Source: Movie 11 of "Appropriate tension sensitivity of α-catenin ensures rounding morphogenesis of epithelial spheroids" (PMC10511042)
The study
Α-catenin links cadherin to actin at adherens junctions and binds vinculin when under tension. The authors put normal or mutant α-catenin into R2/7 cells, a human colorectal cancer line (DLD-1 subclone) lacking α-catenin, and film cell masses in suspension in non-adhesive, V-bottomed rectangular microwells.

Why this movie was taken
To view the cell masses from above and from the side. Nuclei carry histone H2B-GFP (grey/white). Four conditions, left to right: WT α-catenin; L378P (hypersensitive, binds vinculin very strongly); L344P (cannot bind vinculin); WT plus MiTMAB, a dynamin inhibitor that blocks membrane uptake. In each pair, left is the top view (XY) and right the transverse view (YZ), both maximum projections of confocal stacks. The clock shows time after seeding, 6 h to 17.5 h. Scale bar 100 µm.

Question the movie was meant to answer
How do the cells and the cell mass as a whole move and change shape over time, and does this differ between the four conditions?

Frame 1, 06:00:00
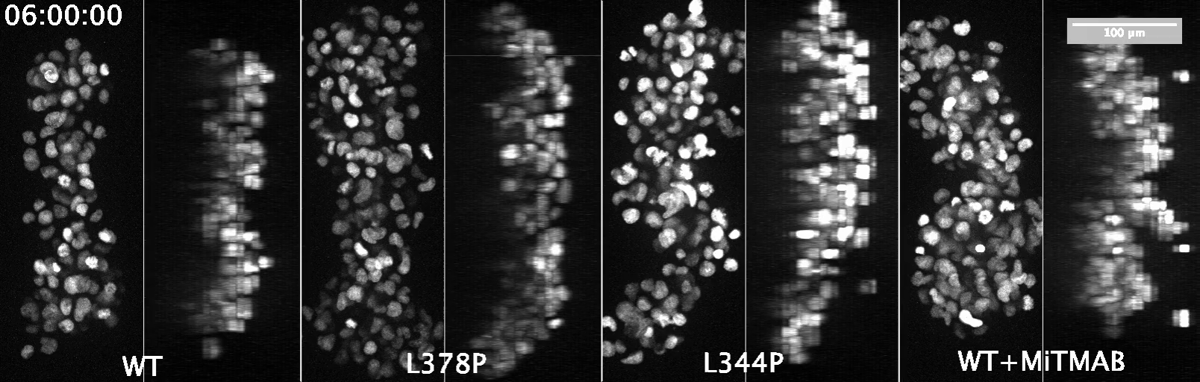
These are human colorectal cancer cells that hold together through cadherin, whose tail connects to actin through α-catenin. When actomyosin pulls on this link, α-catenin unfolds and recruits vinculin, which strengthens the attachment to actin. With no adhesive substrate, the cells can pull mainly on one another, so the shape of the mass should reflect the balance between junctional adhesion, cortical contraction and cell rearrangement. L378P binds vinculin too readily and L344P cannot bind it, so the pair tests whether tension sensing controls how the mass moves and compacts. MiTMAB asks whether dynamin-dependent uptake, perhaps including junction turnover, is also needed.

By 6 h the cells in all four conditions have gathered into elongated masses several nuclei deep, probably moulded by the trough. None has rounded up into a compact spheroid. WT cells form a narrow strand, L378P cells a broader one, and L344P cells a bent mass with a gap along one side. MiTMAB-treated cells form two lobes joined by a thinner region, and a few nuclei lie apart from the mass in the transverse view. These differences may partly reflect seeding. Condensed, irregular chromatin in some MiTMAB-treated cells suggests mitosis. H2B-GFP reports nuclei only, so junctions and vinculin must be inferred.

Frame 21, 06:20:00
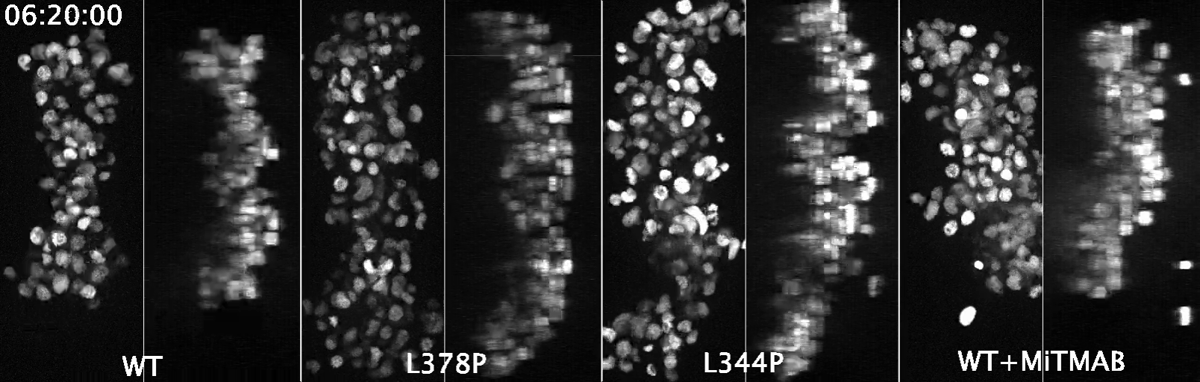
The WT mass is contracting only modestly along its long axis, from about 280 to 260 µm, mostly in the first few minutes. Its ends broaden around a narrower middle, so cells are probably pulling inward through linked junctions and rearranging. Between 06:18 and 06:20 the whole strand also shifts about 20 µm along the trough at nearly constant length, so it slides as one body on the non-adhesive surface. The MiTMAB-treated mass shortens early too, and its two lobes merge, so dynamin inhibition has not stopped this early movement. One bright, compact nucleus stays behind as its end retracts, so that cell is poorly attached. Its smooth condensation fits a dying cell better than the mitosis suggested earlier.

L378P cells stay in a long, broad mass that changes little, although its ends reach the edge of view. The L344P mass stays bent and becomes more deeply indented in the transverse view, perhaps because groups of cells move without pulling evenly together. One L344P cell keeps clumped, mitosis-like chromatin that becomes elongated. A crescent nucleus hugging a rounder one persists, possibly a cell engulfing its neighbour.

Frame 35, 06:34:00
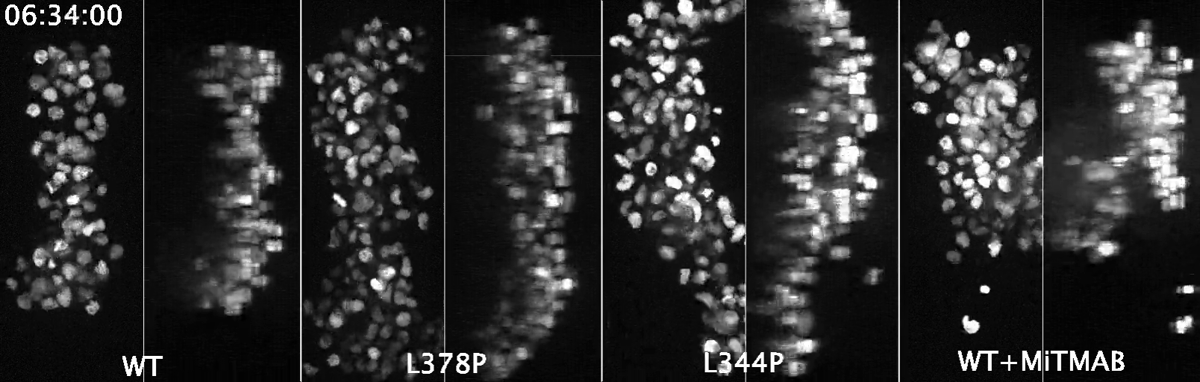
The MiTMAB-treated mass is still rearranging its architecture. Between 06:22 and 06:24 its trailing end draws in abruptly, and in the transverse view a dimmer group separates partly from the compact main body. If the detached cells mark the trough floor, this end has probably lifted and begun folding over the body. Such speed suggests that a held end was released, by tension or by slipping on the wall, rather than cells crawling individually. The detached nucleus elongates and then becomes irregular, which is compatible with fragmentation in a dying cell but not proof of it.

WT cells have nearly stopped shortening: the strand stays about as long while its waist evens out, so rearrangement continues. L378P cells keep their broad arrangement, with only slight inward movement at one end. The L344P mass shifts its far segment sideways between 06:28 and 06:32 and its indentation becomes shallower, so cells without vinculin binding still move collectively, although the mass remains extended and bent.

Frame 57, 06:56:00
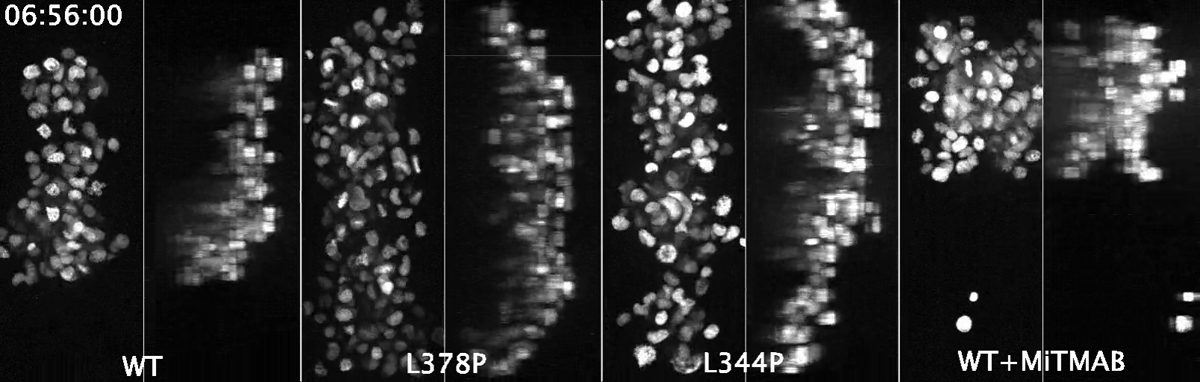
The MiTMAB-treated cells complete the folding begun earlier. The raised trailing group draws in steadily, mostly after 06:40, and joins the main body, cutting the mass from about 210 to 150 µm long while it becomes a thick block in the transverse view. Intact junctions probably transmit contraction across the group, so dynamin inhibition still permits early compaction. The detached nuclei stay in place; the larger rounds up smoothly, which fits condensation better than the fragmentation suggested earlier.

WT shortening had only paused: the strand holds about 250 to 260 µm until 06:42, sliding back and forth along the trough, then shortens to about 220 µm by 06:56 as one end curls off the trough floor, probably because cohesion and contraction outweigh the weak hold of the non-adhesive surface. Part of this loss is foreshortening by the curl rather than cells packing closer.

L378P cells remain extended, bowed at both ends, without comparable shortening. The L344P far segment swings into line by 06:38, leaving a sparse link that nuclei later fill, so the mass straightens without shortening. Its ring-shaped chromatin suggests one cell in prometaphase.

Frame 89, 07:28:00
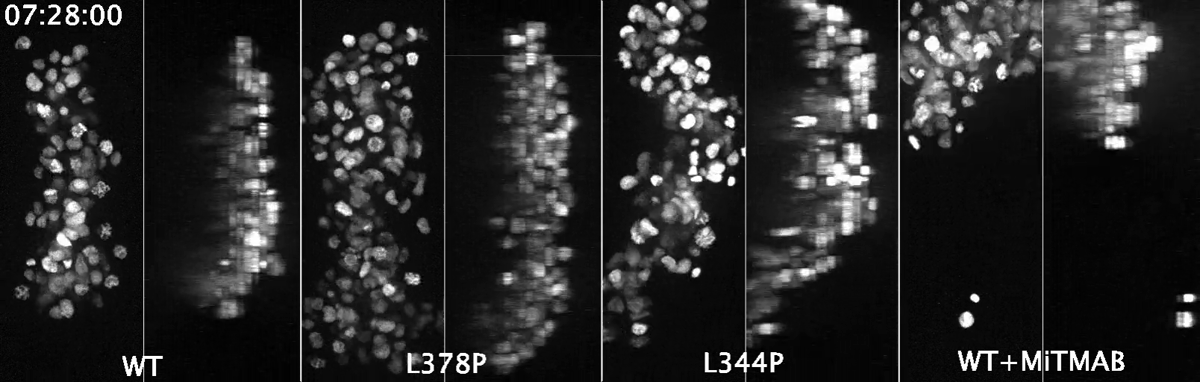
The MiTMAB-treated mass moves as one body: it tips and recovers once within a few minutes near 06:58, its cells round up into a broad clump, then between 07:16 and 07:24 the clump abruptly shifts or rolls partly out of view. The detached nuclei stay put, so this is real displacement. Cells therefore still cohere under dynamin inhibition, probably slipping or tipping as internal tension and wall contact change, though further compaction cannot be judged.

WT cells reverse their shortening in two steps: length recovers to about 235 µm by 06:58 and stays there, then the strand straightens and narrows between 07:14 and 07:16, reaching about 260 µm and holding it. The earlier curl was thus not stable compaction; such quick recoveries fit a bent strand springing straight better than cells slowly rearranging.

L344P cells lose the straightening noted earlier. Their middle and far segments bow in opposite directions, and the thinning far end lifts and retracts late, so lifting an end does not require vinculin binding.

L378P cells stay a broad sheet-like mass, with only one end drawing in slightly and straightening.

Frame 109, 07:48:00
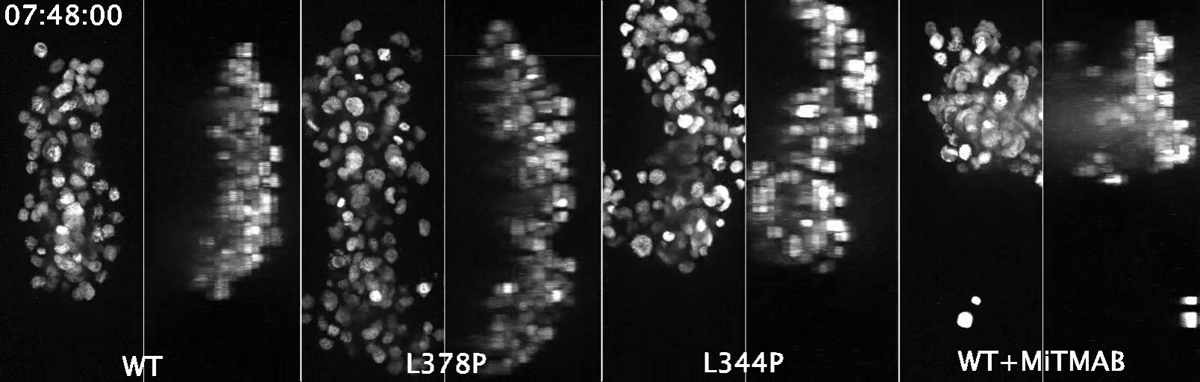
L344P cells now make the largest move: the lifted far end folds back over the mass, steeply from 07:28 to 07:32 and more gradually until about 07:40. The thin tail becomes a thick lobe raised off the floor in the transverse view, then holds its shape while a narrower neck still links it to the near segment. Cells without vinculin binding can therefore fold and compact locally, probably by contraction through the remaining junctions, but the mass has not fused into one body.

The MiTMAB-treated mass comes back into view by 07:32, still coherent and deep, and crowds into a blocky clump with little further shortening. The displacement noted earlier was thus partly reversible, as expected of rolling or slipping.

WT cells again shorten their strand, gradually, from about 260 to 240 µm as it straightens, so its length still fluctuates. L378P cells stay extended, though one end rises further off the floor, hinting at slow bending.

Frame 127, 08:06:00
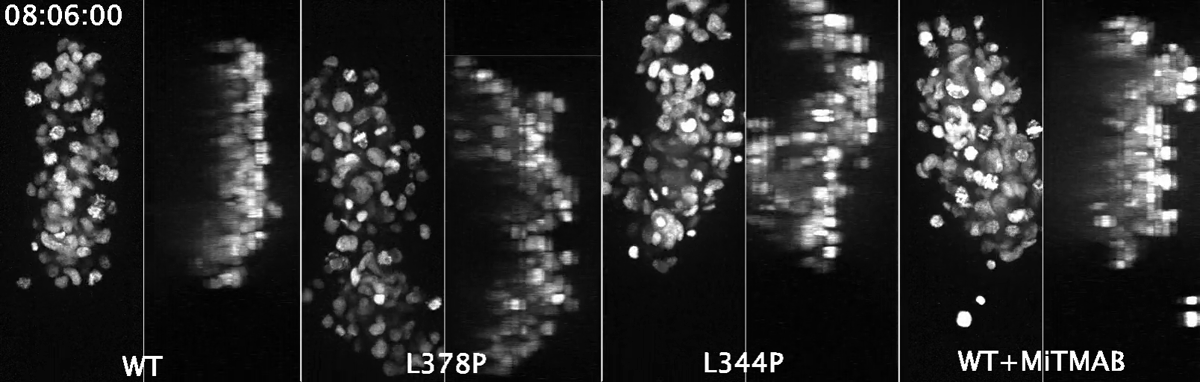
The MiTMAB-treated cells now undo their compaction. From 07:54 the mass lengthens steadily from about 140 to 215 µm: cells reappear at the trailing end, and in the transverse view the deep clump slides apart into two offset groups, then flattens quickly into a thinner column between 08:04 and 08:06. The detached nuclei stay put, so the mass is really unfolding. The earlier compaction was therefore largely a reversible fold, probably because the stacked cells had not built lasting junctions or contraction fell; slipping in the trough could contribute.

L378P cells make their first large move: one end lifts off the floor and draws inward, mainly after 08:00, taking about 30 µm off the mass. This supports the slow bending suspected earlier and fits tension transmitted along linked cells.

In L344P, the raised lobe creeps over the near segment and the neck fills with nuclei, so the fold tightens. WT cells stay a straight strand, shortening only slightly.

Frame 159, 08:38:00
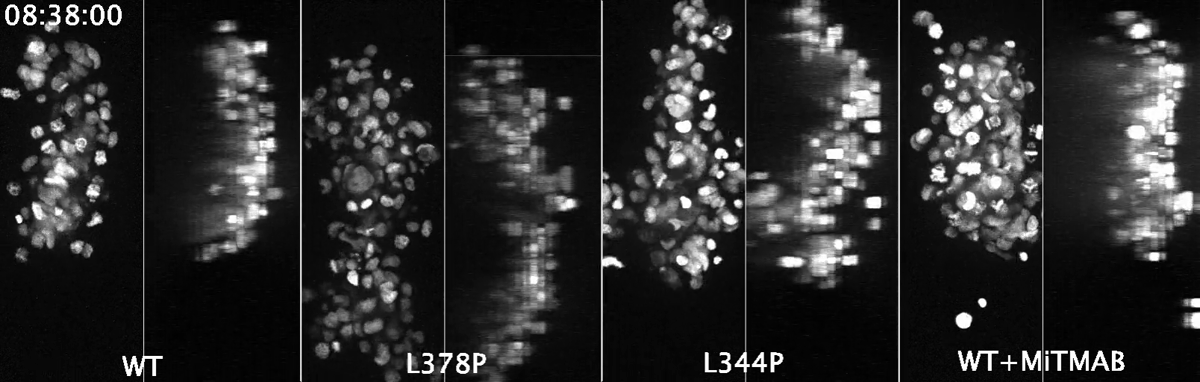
L344P cells partly lose the fold that had been tightening. The far group draws in until about 08:28, then slides back out, leaving a loose group with a visible gap and a slender strand of cells above it. Cells without vinculin binding can therefore bend the mass, but the folded layers have not locked together, probably because junctional pulling is too weak or uneven to hold them.

L378P cells divide their mass into two domains: one half stays raised and deep, while the other straightens into a thinner column, with a narrow waist between them. Strong linkage has not yet produced overall compaction; local tension is probably bending the mass at the waist.

WT cells bow their strand along the trough, and one end lifts again, with little net shortening.

MiTMAB-treated cells realign their offset groups by about 08:12, then shorten modestly into a coherent block, so the unfolding has stopped. Bar-like chromatin in that block suggests metaphase plates, so some treated cells still enter mitosis.

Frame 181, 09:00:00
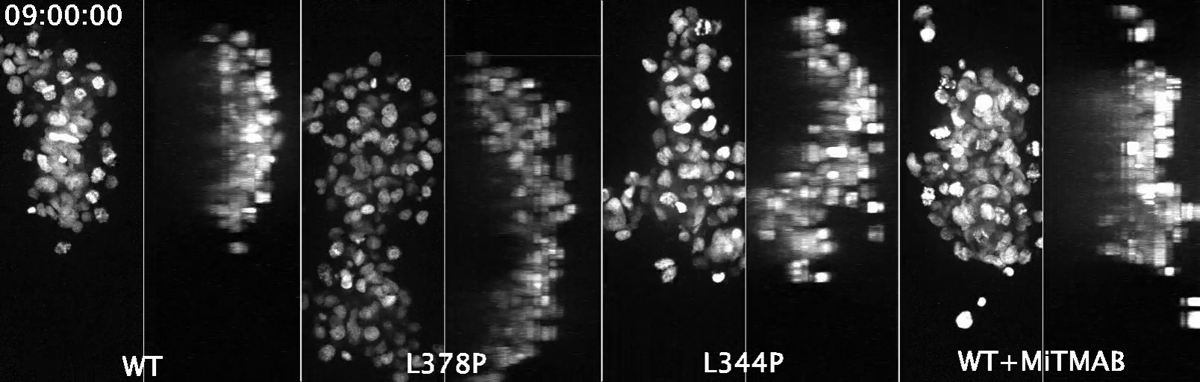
WT cells resume compaction: one end draws in, mostly by 08:52, and the strand loses about 15% of its length while nuclei crowd into its middle. A single cell trails behind this end, so cohesion is not equally firm everywhere.

L378P cells erase most of the step between their two domains, chiefly around 08:48 to 08:52, forming one continuous, gently curved column in the transverse view. The waist noted earlier was therefore a reversible bend, not a lasting division; the mass stays long, although it may be redistributing tension.

L344P cells close the gap around the far group by about 08:42 and build a thick raised lobe, but a narrow arm persists, so compaction remains local.

MiTMAB-treated cells retract one end, mainly after 08:52, leaving two cells across a widening gap. The main body remains cohesive. A plate-like mitotic figure persists without a clear anaphase, but this interval is too short to infer arrest.

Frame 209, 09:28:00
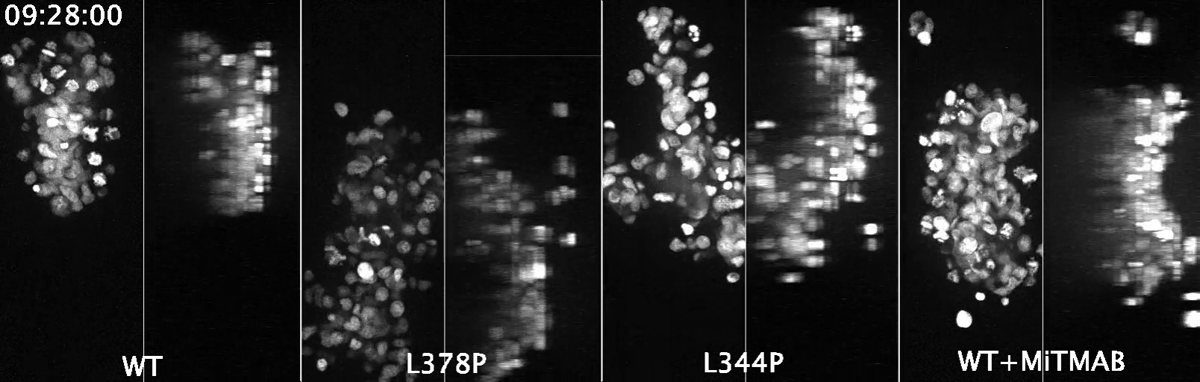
L378P cells make their largest move so far: one half of the mass peels up from the trough floor and draws inward, mainly after 09:14, taking about 40 µm off its visible extent. The transverse view shows these cells high while several others stay near the floor, so pulling is probably transmitted through most linked cells but leaves some weakly attached ones behind. The raised half looks dimmer, probably because it lies deeper in the imaging path. The redistribution of tension suspected earlier thus now looks like active folding.

WT cells keep their compaction. The trailing cell closes on the end by about 09:08, and the opposite end lifts later without the strand lengthening.

MiTMAB-treated cells shift as a coherent body toward the detached nuclei, and their middle lifts into a shallow arch between lower ends, while the two cells left behind stay separate. Clumped, mitosis-like chromatin persists at the edge without clear anaphase.

L344P cells tilt their narrow arm but keep the bent shape; contraction still has not drawn arm and lobe together.

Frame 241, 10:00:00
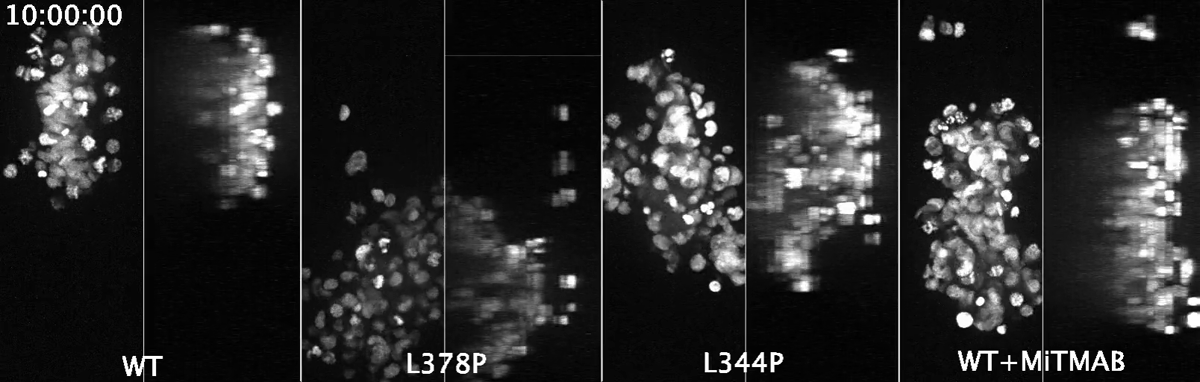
L378P cells lift one end much further: the visible mass shortens by about a third, mainly between 09:32 and 09:44, and the transverse view shows a deep mound rising off the floor. Nuclei near the far end shift slightly toward the raised half, so some convergence is likely. But the raised end reaches the top of the imaged depth, so much of the apparent shortening may be cells tilting out of view rather than packing together. A few nuclei stay near the floor along the path of retreat. Strong linkage probably carries the movement across most of the mass, but these cells lose or lack firm attachment.

L344P cells also become more compact. Their arm draws in steadily from about 09:30, taking about 30 µm off the mass, and merges with the lobe in the transverse view, so vinculin binding is not essential for this step; earlier reversals leave its stability uncertain.

MiTMAB-treated cells flatten their arch by about 09:48, lengthen modestly and reach the nearest detached nucleus. One edge cell separates its chromosomes at about 09:32 to 09:36, and the two compact masses then remain close together, arguing against a block at metaphase; cytokinesis cannot be judged from H2B.

WT cells lower their raised end by about 09:48 with little length change, then bow gently.

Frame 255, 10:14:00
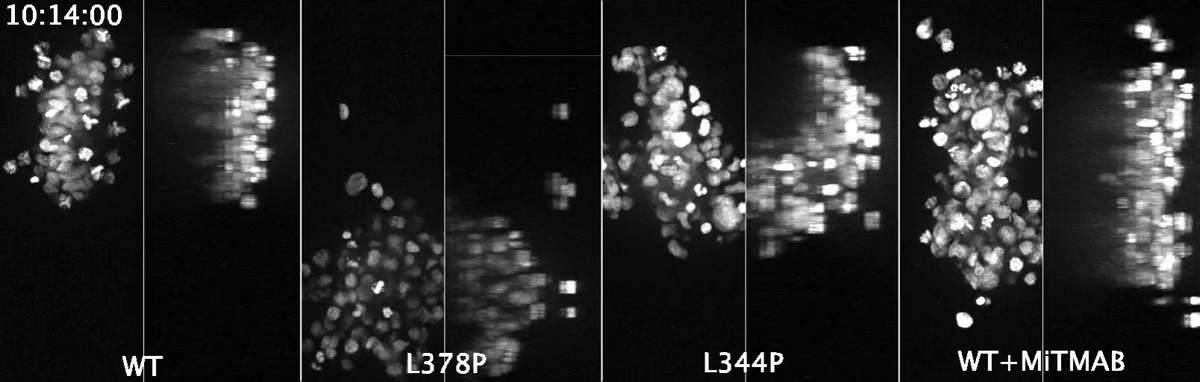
L378P cells briefly undo and then restore their raised, shortened form: the raised end swings back out by about 10:06, then withdraws abruptly between 10:08 and 10:10, turning its sloping profile into a deep, blunt block. Nuclei lower in the mass move far less, so this looks like one end tipping up about a hinge, perhaps after release from the wall. Part of the raised end may lie above the imaged depth, so tighter packing is not shown. One trailing cell follows toward the mass, while the farthest stays put.

L344P cells jump two minutes later, between 10:10 and 10:12. The whole mass shifts along the trough, and its far part moves further and sits high above the floor, making a sharp step with the rest and cutting its length to about 195 µm. The merger of arm and lobe noted earlier has thus not become a uniform compact mass, although these cells clearly still move collectively without vinculin binding.

MiTMAB-treated cells retreat from the detached nuclei they had just reached. Between 10:06 and 10:08 nearly the whole mass slides about 15 µm at once, reopening a gap, and continues toward the cells left behind earlier, which it nearly reaches. This is mainly translocation of a cohesive body, probably slipping.

WT cells straighten their bowed strand, with one end still raised and little length change.

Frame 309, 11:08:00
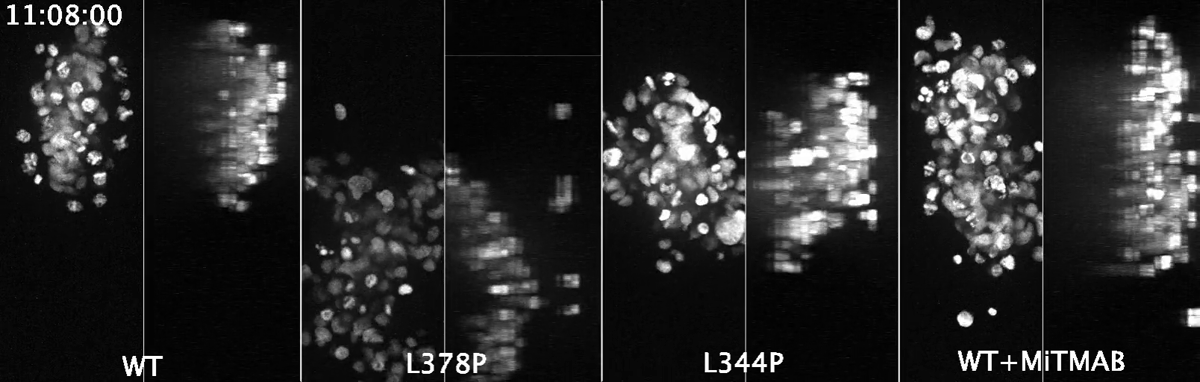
L378P cells lose the deep, blunt form described last time. It tightens slightly until 10:40, then by 10:50 the raised end slides back out and settles into a long slope, suspended above the stragglers that still sit on the floor. A nucleus-free gap also opens within the mass. This repeated reversal suggests contraction is being released, or the mass is tipping or slipping, before the new fold can be stabilised.

L344P cells instead draw in their arm, mostly between 10:32 and 10:50. The sharp step softens as raised and lower groups overlap in a rounder, deep clump, so compaction has advanced without vinculin binding, although a few cells trail.

WT cells keep their length but now lift both ends, curving the strand about its middle.

MiTMAB-treated cells continue the retreat from the detached nuclei begun before 10:14 and close the gap to the two cells left behind, so those cells rejoin the body. The clumped chromatin at their edge persists as rounded lobes, now fitting nuclear fragmentation better than mitosis.

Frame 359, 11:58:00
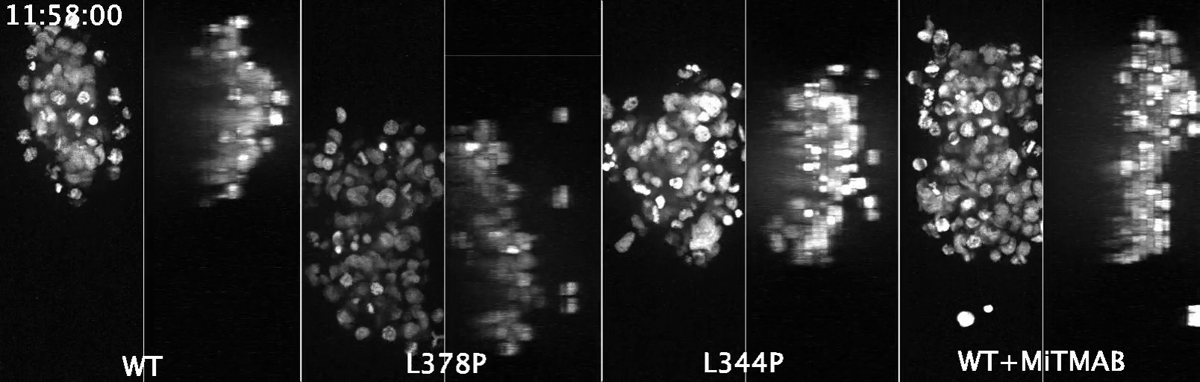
L378P cells level the long slope noted last time. The raised end first tips up further around 11:24, then drops back abruptly between 11:26 and 11:28, so the mass lies as a column of fairly even height. Its lower half shifts by only a few micrometres in this step and the stragglers on the floor do not move, so the change is a hinge-like tilt of one end more than a slide of the whole. One end later rises again. The main body thus moves as a linked unit while the stragglers remain outside it. About 205 µm long once level, the mass had not lastingly compacted while one end was raised.

L344P cells even out their step by about 11:32 and hold a short, broad clump. Compaction now looks more lasting without vinculin binding.

WT cells sharpen their arch, and a cell trailing from one end until about 11:40 is later close to the mass again; length hardly changes.

MiTMAB-treated cells lift one end while the other stays low, mainly after 11:40. A bar of chromatin at the edge appears as two parallel bars by 11:58, consistent with early anaphase.

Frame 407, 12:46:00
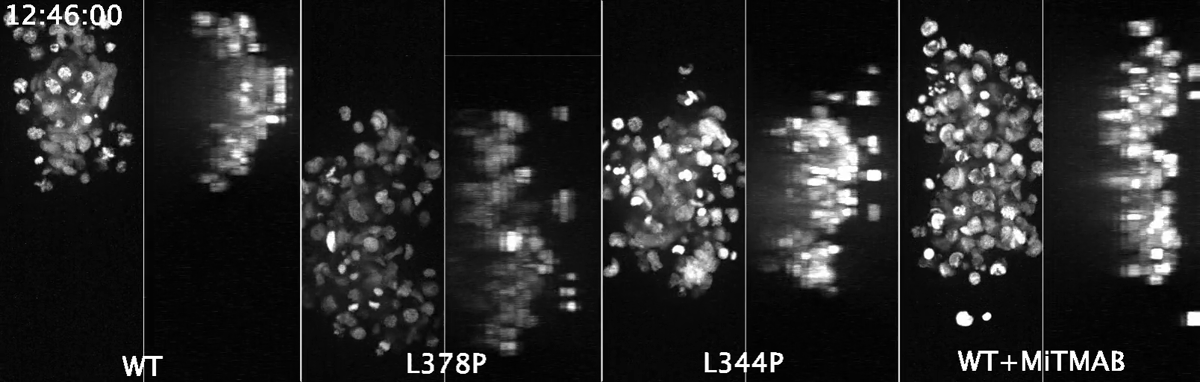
L378P cells again level their mass instead of holding a fold. The raised end comes down mainly between 12:14 and 12:30, turning the slope into a long column of fairly even height, while the stragglers stay on the floor. Strong vinculin binding has still not produced stable compaction; relaxed contraction or slipping could explain the reversal.

L344P cells keep their deep clump as it slides along the trough, leaving a few cells behind. A notch in the transverse view again sets off the dense end lobe, so the compaction noted earlier is lasting but incomplete.

MiTMAB-treated cells lower their raised end and form a straighter, slightly narrower column. Its end advances toward the detached nuclei mostly by 12:14, suggesting modest stretching of a cohesive mass.

WT cells blunt their arch: between 12:14 and 12:18 one end of the main body draws inward abruptly by about 25 µm, leaving a few rounded cells trailing, and later the other end forms a thick raised lobe. That lobe touches the edge of view, so contraction cannot be separated from sliding.

